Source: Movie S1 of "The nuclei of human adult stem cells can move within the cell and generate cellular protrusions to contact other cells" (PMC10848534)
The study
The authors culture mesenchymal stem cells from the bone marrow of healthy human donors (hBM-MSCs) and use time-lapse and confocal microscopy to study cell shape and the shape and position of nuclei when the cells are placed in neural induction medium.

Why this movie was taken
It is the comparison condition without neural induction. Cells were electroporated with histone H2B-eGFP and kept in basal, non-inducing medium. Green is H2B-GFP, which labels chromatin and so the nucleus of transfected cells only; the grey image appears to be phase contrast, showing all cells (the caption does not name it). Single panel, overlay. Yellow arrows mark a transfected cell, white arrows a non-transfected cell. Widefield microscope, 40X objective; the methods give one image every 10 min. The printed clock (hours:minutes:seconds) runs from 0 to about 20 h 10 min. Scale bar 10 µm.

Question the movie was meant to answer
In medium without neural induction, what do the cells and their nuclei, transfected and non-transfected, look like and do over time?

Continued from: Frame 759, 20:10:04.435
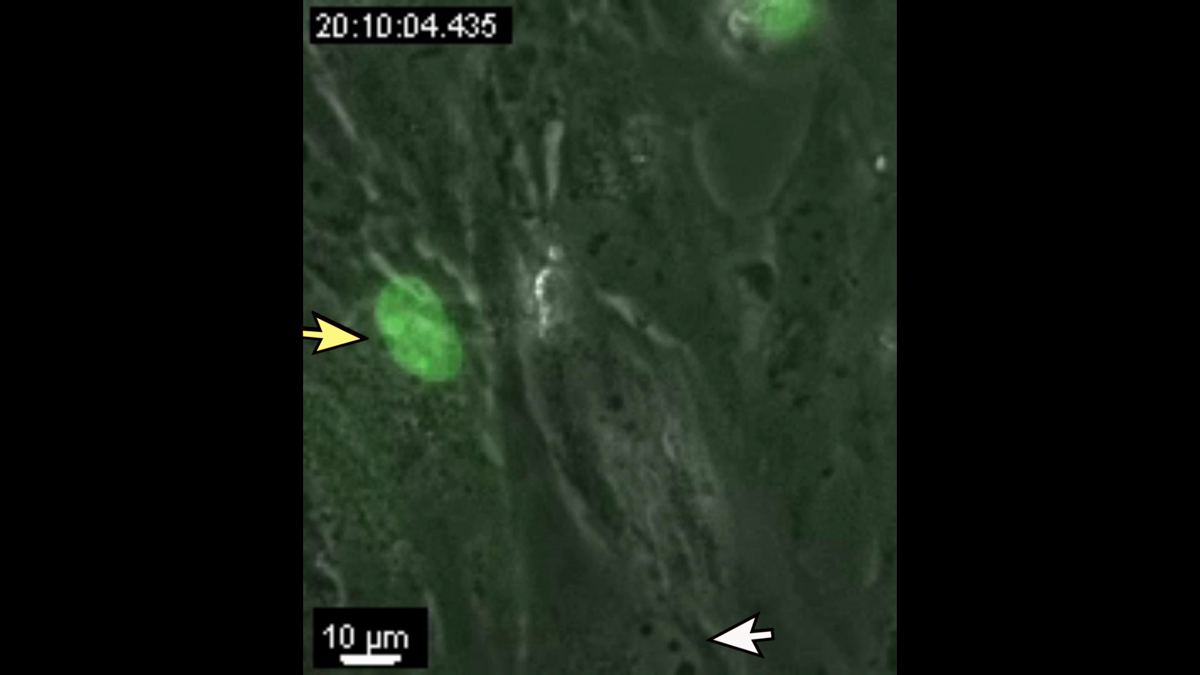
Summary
Spread stem cells hold themselves to the dish by adhesion and cytoskeletal tension, and forces inside the cell can move the nucleus. In this attached layer, cells slide past one another and remodel their margins.

The transfected nucleus travels roughly 18–20 µm beyond the shared drift between 00:10 and 01:20. It starts to turn after about 02:00, turns about 50° between 03:10 and 04:00, and has turned some 80–90° by 04:40. It mostly creeps until 09:30, advances 5–6 µm by 11:20, pauses until 16:30, then reverses toward its granular cytoplasm by 20:10.

The non-transfected nucleus, followed mainly by its nucleoli, also moves in episodes and reverses. It advances about 20 µm beyond the layer's shift from 04:30 to 07:20, then goes back about 19 µm by 11:20 and slows. It moves on and rotates about 30° between 13:50 and 16:30, and travels about 9 µm more from 17:50 to 20:10.

Actomyosin and microtubule motors probably drive this, but neither is labelled, and transport within the cell is not fully separable from cell movement. Rounded, loose cells repeatedly pass over the layer.

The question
Without induction, both marked cells stay flat and attached, and their nuclei move, pause, reverse and turn. Neither visibly divides or rounds up. The transfected nucleus stays broadly oval, about 20 by 12–13 µm from 01:40 onward, with modest blunting, flattening and indentation (02:50, 04:40, 13:50). The non-transfected nucleus shows an oval outline only at times, as at 01:10, 07:40 and 16:30, and elsewhere its nucleoli show position.

The movie answers partly: clearly for the transfected nucleus, well for the other's movement, poorly for its shape. In a companion movie of neural induction, by contrast, the labelled cell rounds up and its nucleus becomes compact, curved and peripheral. One marked cell of each kind cannot show whether transfection alters behaviour, and nuclear thickness is not measured.

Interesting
First, the largest H2B-GFP patch, nearly 7 µm long at 01:50, shrinks to 3–4 µm by 04:00, while H2B-GFP in the rest of the nucleus rises, about doubling between 01:20 and 20:10. Excess histone may first collect in nucleoli or aggregates, then enter chromatin. In cancer cells, overexpressed labelled H2B collects in nucleoli in a minority of cells, and that fraction falls over days (PMC6165600). The shrinkage is clear, but this explanation is a guess, since focus and display limits affect brightness. Confocal stacks with a DNA dye and a nucleolar marker, plus FRAP, could test it.

Second, the non-transfected nucleus goes out and back by nearly 20 µm, and both nuclei rotate nearly as rigid units, the transfected one ending almost parallel to its marginal ridge. Glioma and primary fibroblast nuclei confined to narrow tracks also reverse by themselves (PMC3972233), so neighbours and margins here may act as a track. I am confident of the movements, less so of the smaller rotation, and unsure of the cause. Actin and microtubule imaging, with myosin or dynein inhibition, could test it.

Third, several loose cells carry H2B-GFP. Electroporation may weaken adhesion or survival, though unlabelled visitors occur too. Looseness is likely; the cause is speculative. Viability dyes and detached-cell counts with mock-electroporated and untreated controls could test it.

